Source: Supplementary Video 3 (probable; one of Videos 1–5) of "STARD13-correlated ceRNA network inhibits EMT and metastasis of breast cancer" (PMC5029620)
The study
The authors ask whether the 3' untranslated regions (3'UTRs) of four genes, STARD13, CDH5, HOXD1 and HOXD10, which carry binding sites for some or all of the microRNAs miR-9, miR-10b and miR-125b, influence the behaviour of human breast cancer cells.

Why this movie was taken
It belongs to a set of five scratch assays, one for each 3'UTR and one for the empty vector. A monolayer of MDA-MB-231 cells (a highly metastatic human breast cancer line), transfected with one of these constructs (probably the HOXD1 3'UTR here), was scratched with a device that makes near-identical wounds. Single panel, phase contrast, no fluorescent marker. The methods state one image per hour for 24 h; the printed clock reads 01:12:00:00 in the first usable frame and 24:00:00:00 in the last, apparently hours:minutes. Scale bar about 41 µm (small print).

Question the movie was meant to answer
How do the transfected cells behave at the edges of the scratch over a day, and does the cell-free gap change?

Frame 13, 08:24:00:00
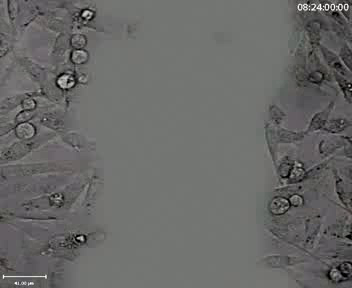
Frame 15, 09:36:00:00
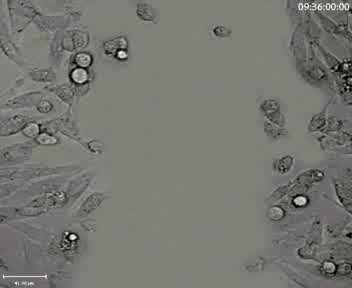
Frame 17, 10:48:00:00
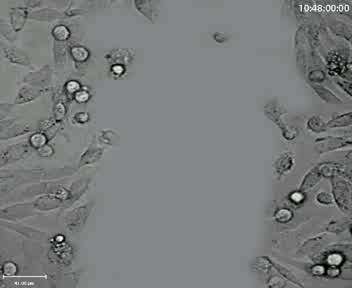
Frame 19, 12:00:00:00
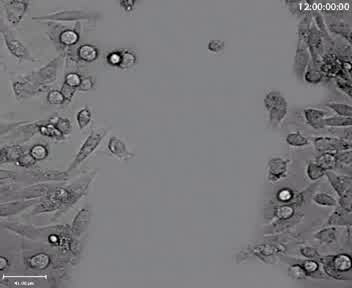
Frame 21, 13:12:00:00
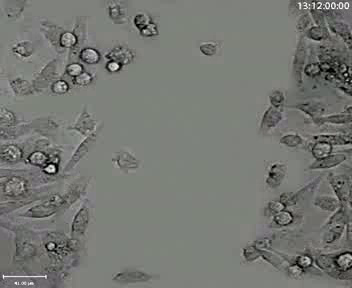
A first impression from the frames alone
The chain's leaders may descend from the island that broke apart. Seen: the partly separated group fragments between 8 h 24 and 9 h 36. A small set of touching cells then stays at the same stretch of margin in every later time point: a two-bodied cell, a dumbbell, a broad plus an oval cell, a round plus a tapered cell, a spindle with a flat cell, and finally the chain from 16 h 48 to 24 h. Inference: the leaders are remnants of a group that lost its rear neighbours, not cells recruited from the intact margin. The notes treat the break-up and the chain as separate events. If they are one lineage, prior isolation by contraction could be what makes leader cells in a weakly cohesive line. Identity is uncertain at this sampling.

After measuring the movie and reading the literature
Did chain leaders come from a broken-up island?
In one event, cells left when a small group at a wound edge broke up may later lead a chain into the gap, but their identity cannot be proven, isolation is not shown to be the cause, and this movie shares its images with another movie of the paper, with a different clock and some cells missing.

The test that would decide this, dense tracking of labelled nuclei, cannot be run on these files, and the measurements that bear on cause go against the idea. The question is whether cells leading a chain into a scratch are survivors of a small group that broke up at the same margin, and whether losing rear neighbours made them leaders.

The sequence is partly real, as one event in one field. The group opens up in frame 13 and is in pieces in frame 15; two or three nearby cells stay there until the chain appears in frame 28. The movie needs care. s006, by file order the Vector movie, contains the same acquisitions: 11 of 20 time points match at zero shift, correlation 0.915-0.985, while no other pair of movies exceeds 0.125. Its clock says 10:00 where main says 24:00, so steps are probably mostly 30 minutes, not 72. The same acquisition does not always show the same cells: the last main time point lacks several gap cells, and the main 'dumbbell' lacks its upper body. I cannot say whether compression or editing did this. As supplied, these two movies cannot show a construct effect.

s006 adds evidence. At 2:30 the group is joined to the right margin; separation is seen only from about 4:00 to 5:30, and two of those images exist only in main. The front cells have a modelled probability of 0.51-0.75 of descending from the set at 4:00, falling to 0.44 with coarser settings; the upper follower scores 0.05-0.28. The remainder was not divided between margin and newcomers. The link across the break-up is weaker, because part of the future set is still attached behind at 3:30.

Isolation as a cause fares badly. The front makes no net advance while most separate, then gains about 31 um from 5:30 to 7:00, near the time of new contacts. A third fragment never leads. Of three independent fields, none repeats the event; in two, leading cells come from attached margin, and one cannot be judged. Those leaders already protrude at their first frame, so their earlier history is unseen.

The passages and figures read in the source paper (Figures 3 and S4) discuss none of this. The nearest opened work has followers pulling leaders out of an epithelial margin. The plainest reading is that the foremost loose cells at a free edge, here perhaps remnants of the group, lead when others join them. Cause is untested. The more consequential result is the shared footage, the conflicting clocks and the missing cells.

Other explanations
(a) A leader joins from the neighbouring margin. For: margin cells lie within 30-40 px of the set; the step 6:00 to 6:30 needs moves of about 17 and 22 px, large for this field; the assignment leaves 0.25-0.5 not traced to the set. Against: the oval at (296,139) at 5:00 lies about 8 px from the dumbbell's lower bulb at 4:30, nearer than any margin cell. The model did not score margin parentage separately. Probability 0.3.
(b) Ordinary marginal chain: the foremost loose cells lead, with no special history. For: s005 spindles and an s002 pair lead from attached margin, though both already protrude at their frame 1 so earlier history is unseen; in s006 the front group later splits and a new strand forms. Compatible with the lineage, but makes isolation irrelevant. Probability that it suffices 0.75.
(c) Altered image content: cells are missing from, or added to, main at shared acquisitions. For: the dumbbell and narrow tip are affected, and the main-only frames cannot be checked. Against: the set and the chain are also seen in s006. Explains all with probability 0.1; distorts the described shapes with probability 0.9.
(d) Division inside the set supplies a cell: no convincing rounded mitosis in it is seen. Probability 0.1.

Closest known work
Nearest opened: PMC6110746 (passages): leaders at an MDCK wound margin are selected by pulling from followers behind. Same: where a margin leader comes from. Differs: cohesive epithelium; rear neighbours are needed, not lost.
PMC4902125 (passages): review of mesenchymal streams, cadherins and contact inhibition of locomotion; cells lose adhesion, move in small loose groups and repolarise on collision. Differs: in the passages read, no wound-edge group that breaks up and then supplies leaders.
PMC13336123 (passages): triple-negative breast cancer wound assays, leaders defined by position with time-lapse. Differs: other lines; no origin from detached groups in the passages read.
Abstract only: PMC9184589 (collective detachment from a leading front, the reverse order); PMC9129880 (Notch in neural crest chain leaders).
Left as new: only the order loosening, brief separation, reattachment, chain front, in 1 event with uncertain identities.

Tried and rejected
Whole-half registration: margins agree only between frames 1 and 13 (about 14 px in y between frames 1 and 3, -11 px between 9 and 11); later estimates disagree, so it was not used. A first cross-movie correlation stopped with an error and was replaced. Segmentation connectivity is too permissive (it joins the group to the margin at 0:00), contact was also read by eye, and front x at 10:00 is another cell. The raw-correlation control at the last pair (0.897) compares a repeat of the same acquisition and is uninformative. The linking model has no positive control on a known lineage. Corrected on re-reading: the number of matching time points is 11, not 12, and the model did not measure margin parentage of the front cells.

